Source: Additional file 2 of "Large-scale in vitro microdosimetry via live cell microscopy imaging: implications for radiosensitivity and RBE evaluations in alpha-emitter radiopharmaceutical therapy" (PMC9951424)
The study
The authors image live cultured cells in 3D by confocal microscopy to measure cell shape, clustering and the position of a tumour-targeting antibody over time, then use these in simulations of the alpha-particle dose reaching each nucleus.

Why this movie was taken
It shows how the antibody behaves on living cells during incubation. The cells are NT2.5, a mouse breast cancer line expressing the rat HER2/neu receptor, at 37 °C and 5% CO2. Green is the anti-HER2/neu antibody 7.16.4 labelled with Alexa Fluor 488, with no radioactive isotope mentioned for imaging. Blue is Hoechst (nuclei). Red is Texas Red dextran in the culture medium, a negative stain that outlines the cells. One panel, 63x objective. Scale bar 20 µm. The printed clock runs from 0 to about 1 h 35 min; whether zero is the moment of antibody addition is not stated. The methods give 12 time points per hour, but the file seems to hold more frames than that. Antibody concentration is not stated for this movie.

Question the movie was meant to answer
Where is the antibody signal on or in the cells, and does its position or amount change during incubation?

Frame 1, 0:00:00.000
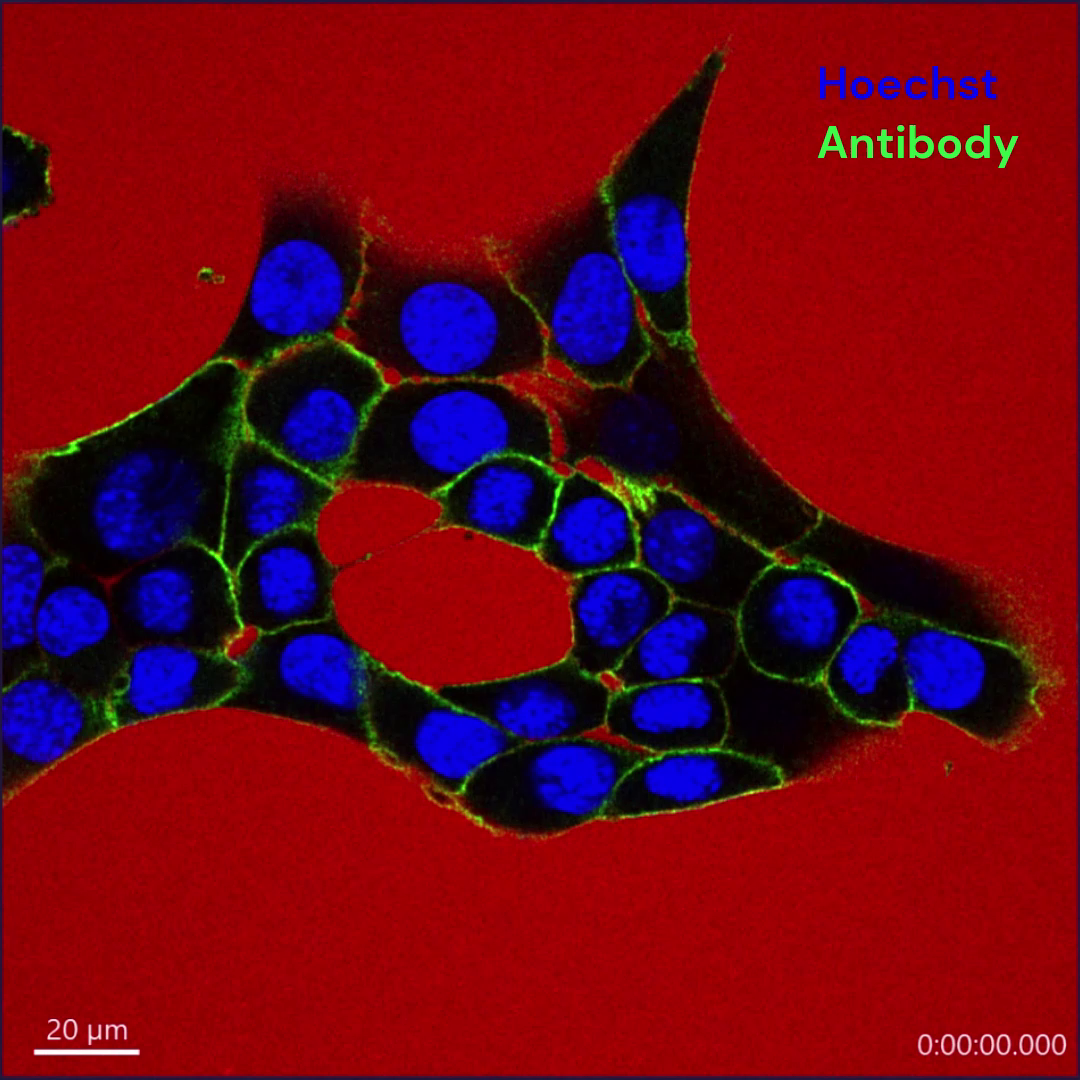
NT2.5 cells are epithelial tumour cells carrying rat HER2/neu, a receptor tyrosine kinase, in their plasma membrane. Antibody 7.16.4 binds its extracellular domain. In other work, HER2 tends to internalise slowly and recycle, but bivalent antibodies can crosslink it and promote endocytosis and loss from the surface. The experiment asks whether bound antibody stays at the surface or moves inward, which matters because an alpha emitter carried closer to the nucleus would change the dose to DNA.

At clock zero the cells already carry antibody at their surface: it outlines most of them, while their cytoplasm is largely dark and no distinct population of internal spots stands out. Binding has therefore begun, whether or not zero marks addition. Contacts between cells are often brightest, probably in part because two receptor-bearing membranes lie together there; a tufted bright patch may be folded membrane seen obliquely. Labelling differs between cells, with several large, spread cells weaker, which could reflect receptor level, access or the height of the optical slice.

The cells exclude dextran, consistent with intact membranes, and their Hoechst-stained nuclei are mostly smooth and oval. Dextran fills narrow clefts and the central gap, so medium, and probably antibody, reaches into the cluster.

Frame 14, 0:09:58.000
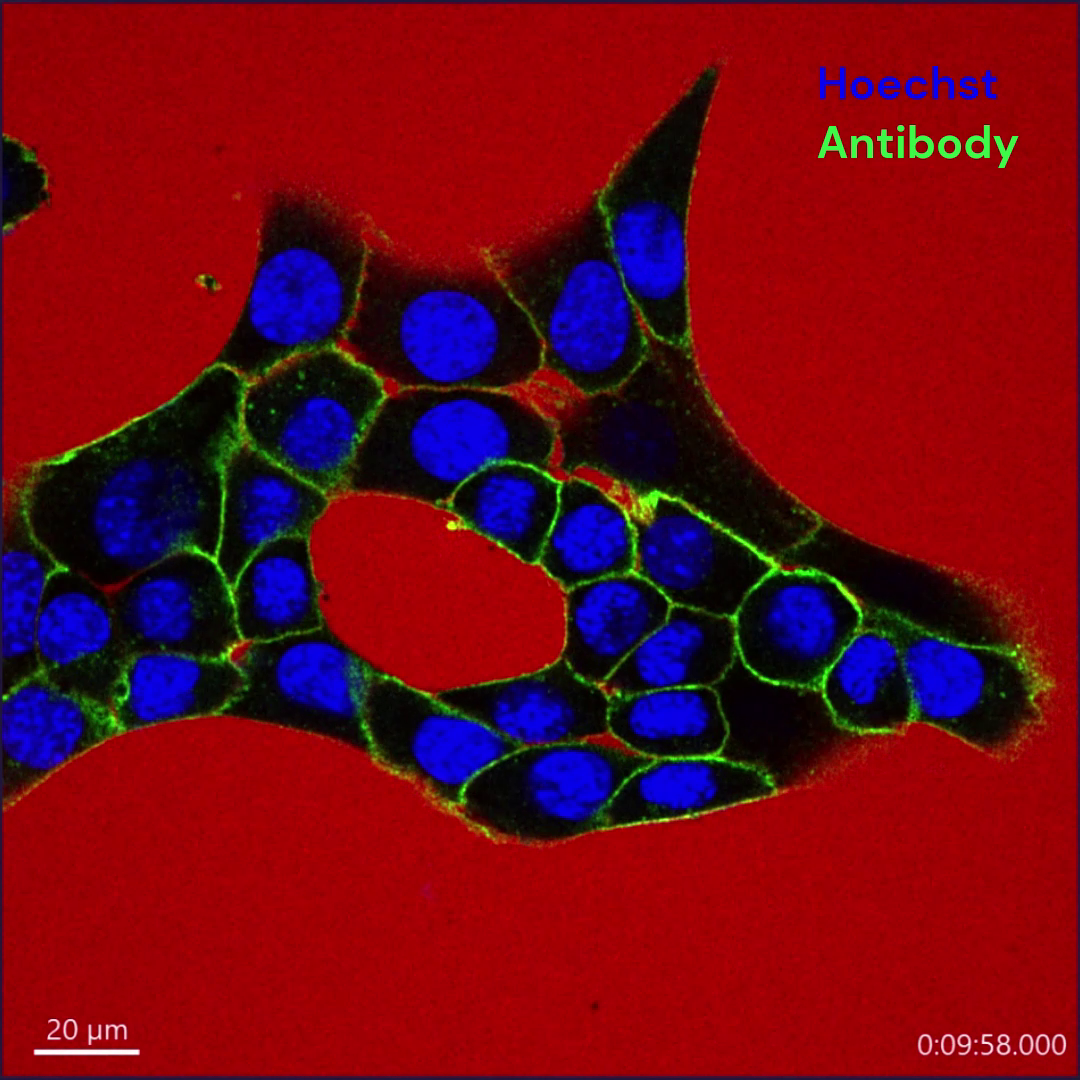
The cells have begun to take bound antibody inside while most stays at the surface. In the polygonal cell above and beside the central gap, a few small antibody spots appear in the formerly dark cytoplasm within five minutes and are more evident by ten; sparse spots also show in some neighbours, including the large spread cell beside it. These are probably early endosomes carrying antibody with HER2/neu, which crosslinking by the bivalent antibody could promote, though a slight focus change could also reveal spots. None clearly lies inside a nucleus.

Many contacts on the far side of the gap meanwhile look brighter, so binding probably still outpaces removal, and several dextran-filled clefts narrow as the cells draw together.

A thin cellular strand across the gap disappears within the first five minutes, and an antibody-rich knob then brightens near one anchorage. This was probably a membrane tether that broke or retracted, gathering its labelled membrane, although it may have left the focal plane.

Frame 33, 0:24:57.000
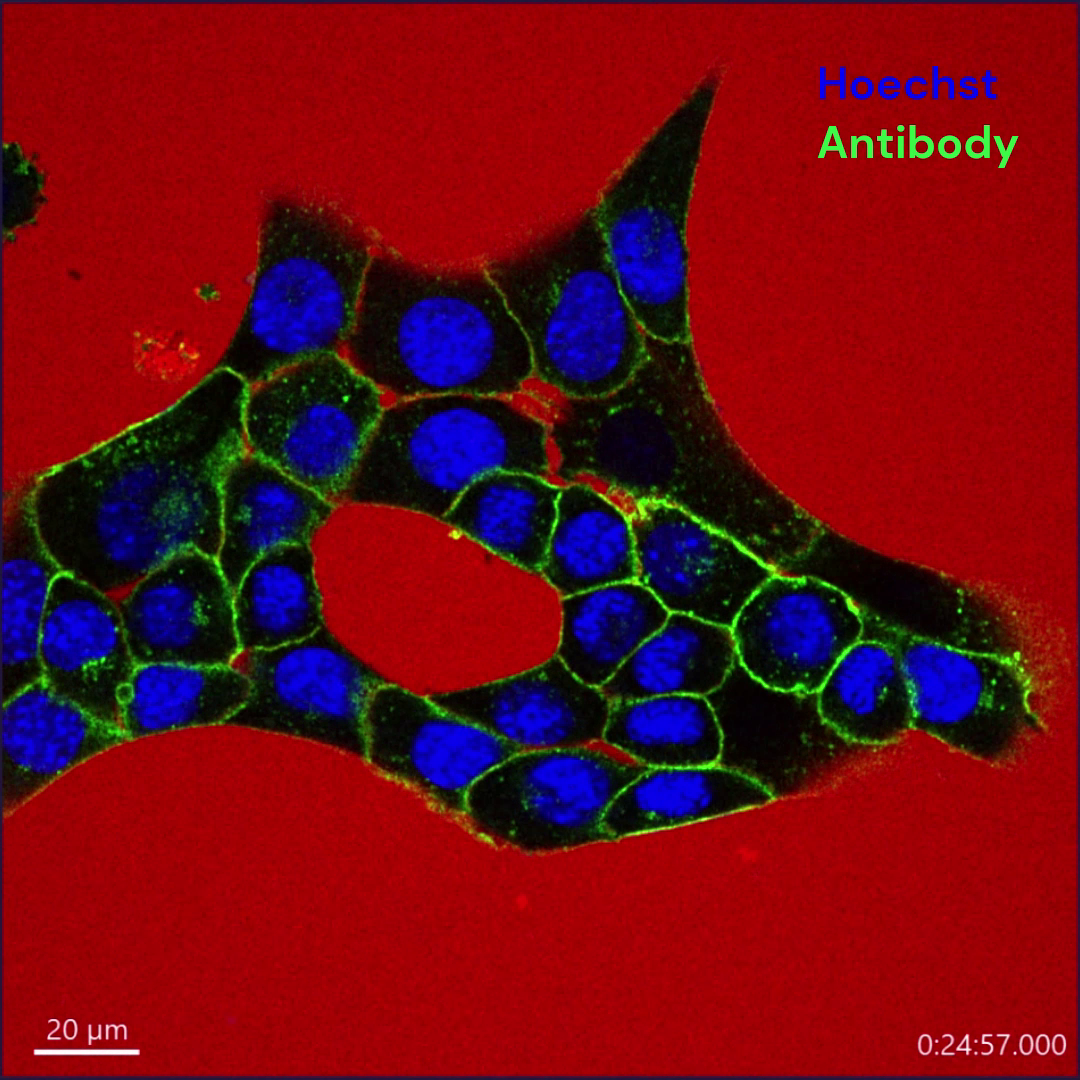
The cells now carry internalised antibody in many parts of the cluster, and in several it is gathering beside the nucleus. Spots increase step by step from about 15 to 25 minutes, including in the weakly outlined spread cell with the dim nucleus, while the nuclear outlines change little. This makes endocytosis more likely than the focus shift I allowed for earlier.

In the large cell left of the central gap and in smaller neighbours below it, the antibody signal concentrates next to or over the nucleus. This fits endosomes carried inward along microtubules toward the perinuclear recycling and late endosomal region, though neither track nor compartment is labelled. Signal overlapping a nucleus probably lies above, below or in a fold, so it does not show nuclear entry.

The surface pool grows at the same time. Contacts among the small left-hand cells, nearly unlabelled at clock zero, now gain clear outlines, so binding still outpaces removal there; antibody may reach these narrow contacts late. An antibody-lined ring about 3 µm wide at a lower-left contact, faintly present from clock zero, also brightens. It may be a large vesicle, a looped piece of membrane or a protrusion seen in cross-section.

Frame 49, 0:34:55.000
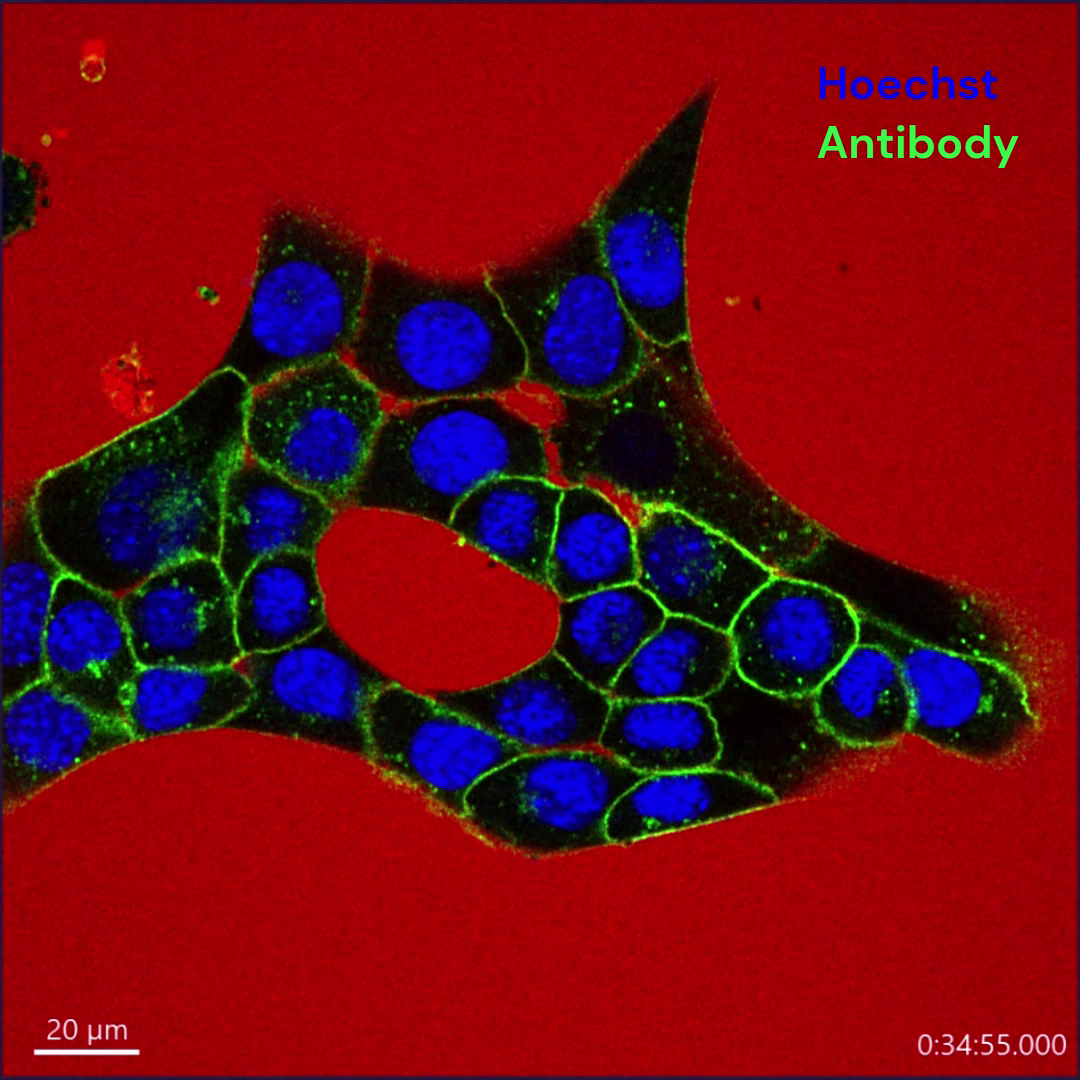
The cells now seem to be consolidating internalised antibody more than taking up a large new share. In the spread cell with the dim nucleus, faint scattered specks give way by 35 minutes to fewer-looking but larger spots around the nucleus, and the polygonal cell beyond the gap also gains distinct spots. This fits early endosomes fusing and maturing as further vesicles deliver receptor-bound antibody, although five-minute sampling cannot show individual fusions, and spots moving into the optical slice could contribute.

In small cells at both ends of the cluster, antibody condenses into compact patches beside the nucleus, strengthening the case for inward transport. Sorting toward lysosomes or recycling is possible, but neither is identified here.

Contacts stay strongly labelled and brighten slightly, so internal gain still occurs without obvious surface depletion. One rounded cell's ragged outline becomes smoother, probably through local membrane remodelling. The antibody-lined ring at the lower-left contact persists in place, although its dark centre is smaller and less clear at 35 minutes. Such persistence makes a passing vesicle or ruffle less likely.

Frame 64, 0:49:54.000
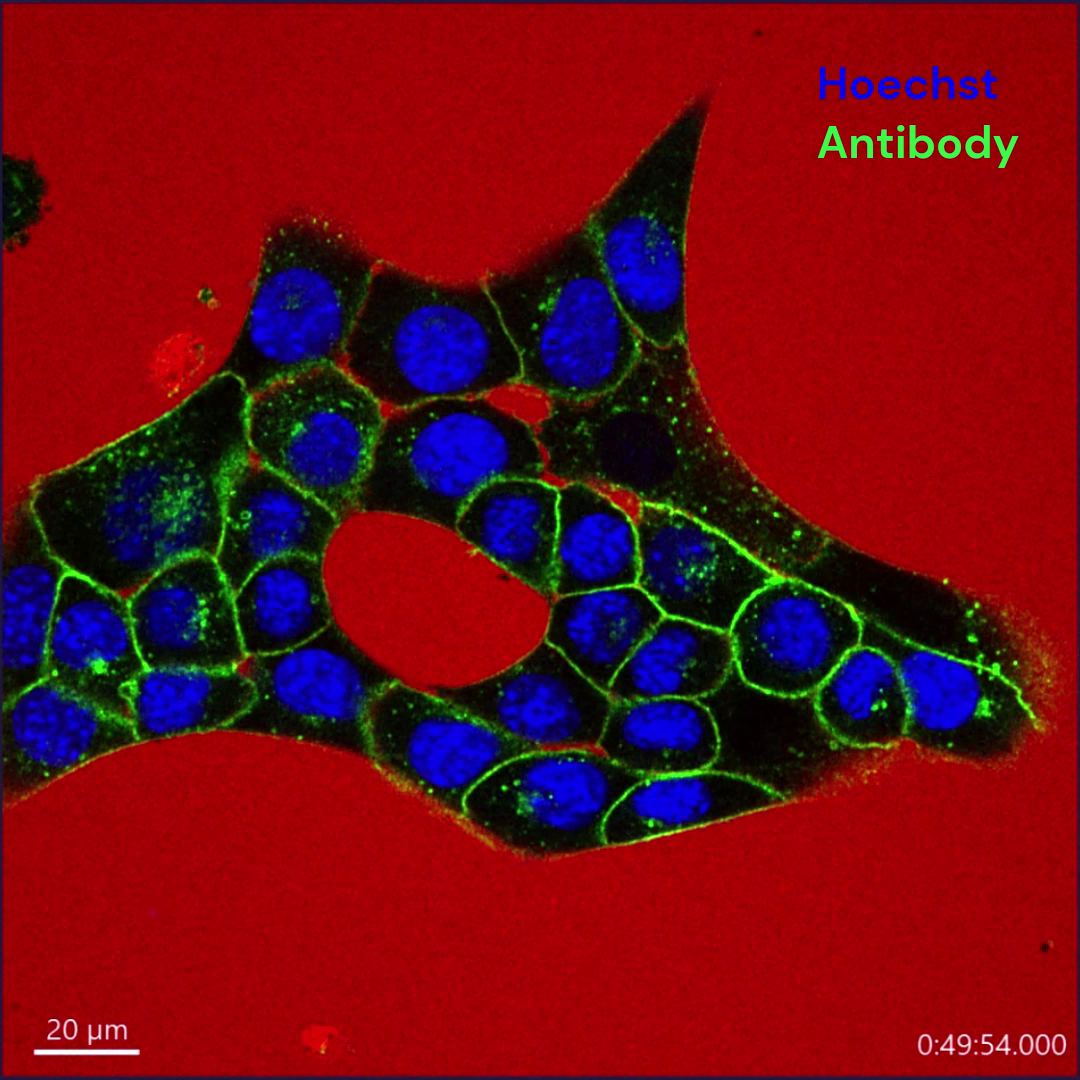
The cells keep moving antibody inward, and internal pools near the nucleus now stand out more. In the small cell below the large left-hand cell, diffuse perinuclear signal sharpens into a cluster of bright spots. The polygonal cell gains bright spots close to its nucleus, and the large cell's patch becomes denser. This gradual gain fits continued endocytosis feeding late endosomes or recycling compartments, although neither is identified.

In the cell between the large cell and the gap, an antibody-lined ring about 2 µm wide with a dark centre becomes clearer beside the nucleus. It is probably a swollen endosome holding receptor-bound antibody on its limiting membrane, but a membrane fold in cross-section could look similar.

Contacts remain strongly labelled, so substantial antibody persists at the surface. The dextran-filled cleft beside the dim-nucleus cell narrows and the central gap shrinks slightly, probably through edge spreading or cortical tension drawing neighbours together. Nuclei stay smooth and dextran is still excluded, so uptake proceeds without visible membrane damage.

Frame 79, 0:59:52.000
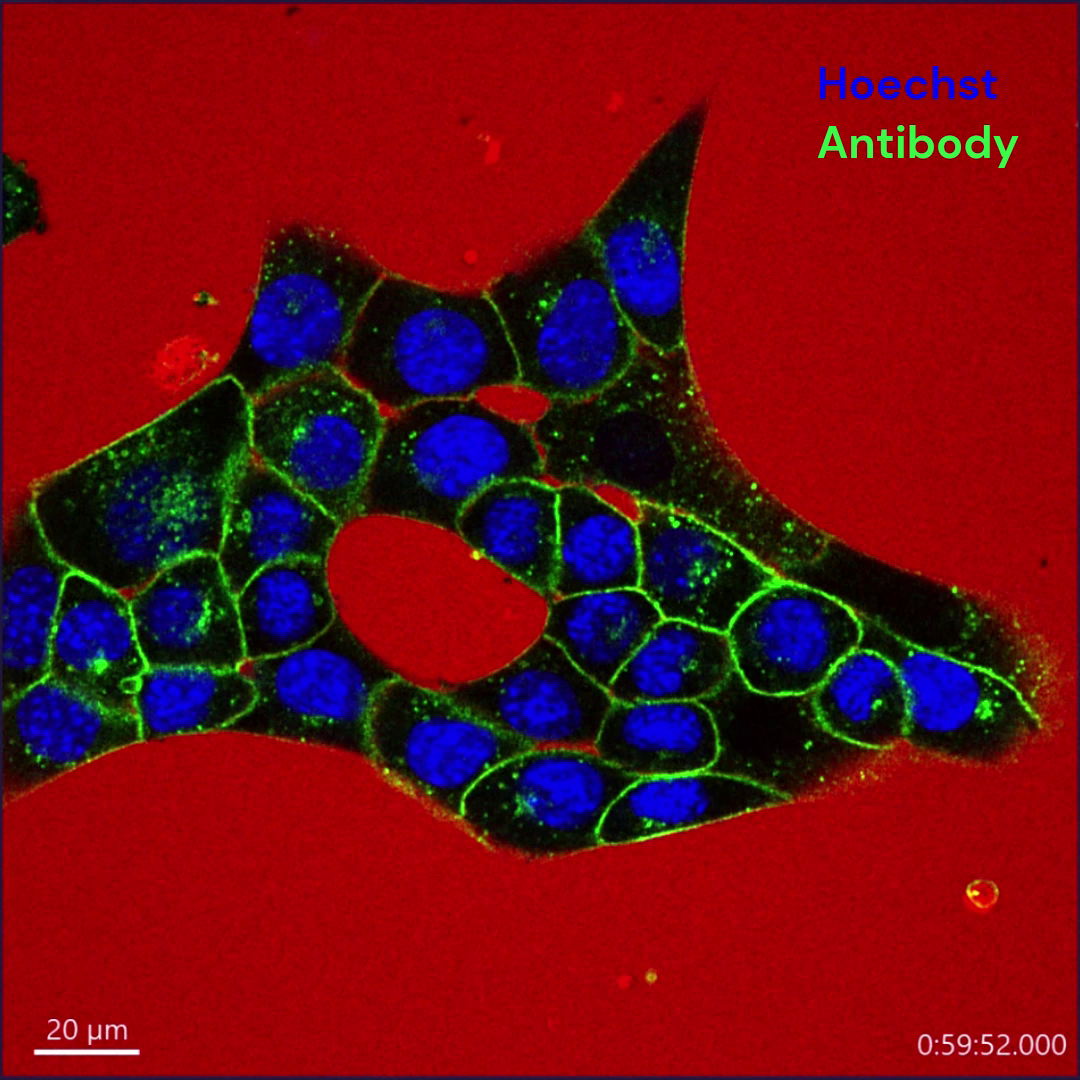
The cells continue to concentrate internalised antibody near their nuclei, but this interval is more redistribution and gradual gain than a new phase. In the polygonal cell above the gap, spots gather more brightly beside the nucleus. The top-row cell with the oval nucleus gains a denser group, and the small cell below the large left-hand cell draws its spots into a more continuous curved patch. This fits endosomes clustering and perhaps fusing after inward transport, while further vesicles arrive from the periphery.

The antibody-lined ring in the cell between the large cell and the gap remains visible for ten minutes, which favours a persistent compartment over a fleeting fold. The separate ring at the lower-left contact also persists, but is pulled into a teardrop or triangular outline as the adjoining contacts straighten. It therefore seems tied to the junction, and is probably an enclosed or looped piece of junctional membrane.

Contacts stay strongly labelled, so most bound receptor has not visibly left the surface. The upper dextran-filled pocket loses its ragged rim and becomes a smooth lens, suggesting bordering membranes retracted small protrusions or tightened their cortex.

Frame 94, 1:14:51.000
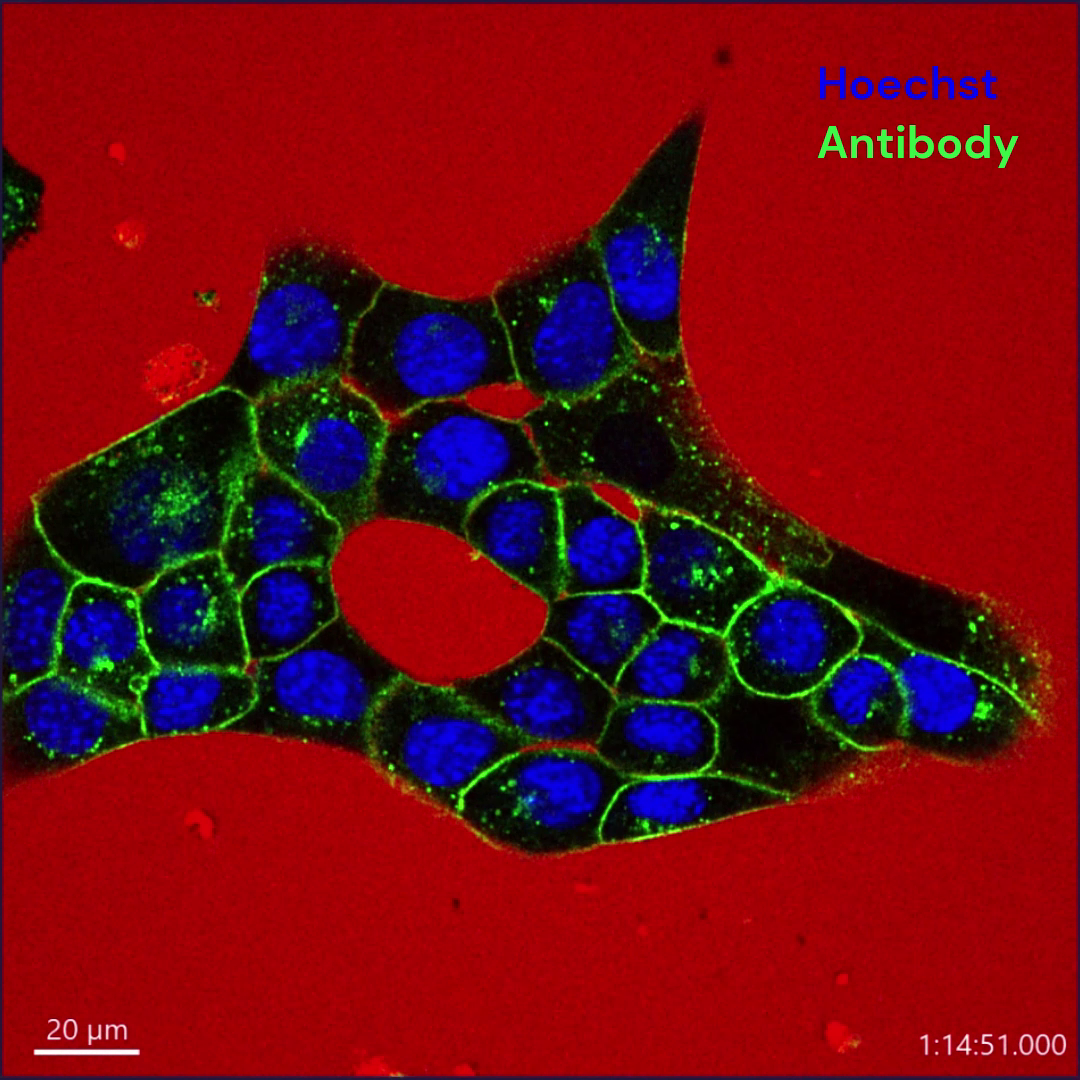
The cells are now mostly rearranging antibody they have already taken up, with little further gain overall. In the polygonal cell up and left of the gap, separate spots draw into a compact bright streak against the nucleus by about 70 minutes, which then persists. This fits endosomes clustering, probably near the centrosome, where microtubules deliver them in many cells. In the small cell below the large left-hand cell, the curved patch also persists, while several separate spots surround it. Spots may be arriving or leaving, and five-minute steps through one slice cannot tell which, but the main pool does not disperse.

The antibody-lined ring beside the gap is no longer distinct, so it may have shrunk, fused or left the slice; the lower-left junctional ring persists and rounds up again.

Contacts remain strongly labelled and have stopped brightening, so gain and loss at the surface may now be close to balance. The left margin draws inward and the upper dextran pocket flattens into a narrower lens, probably through cortical tension and membrane spreading, while dextran stays excluded.

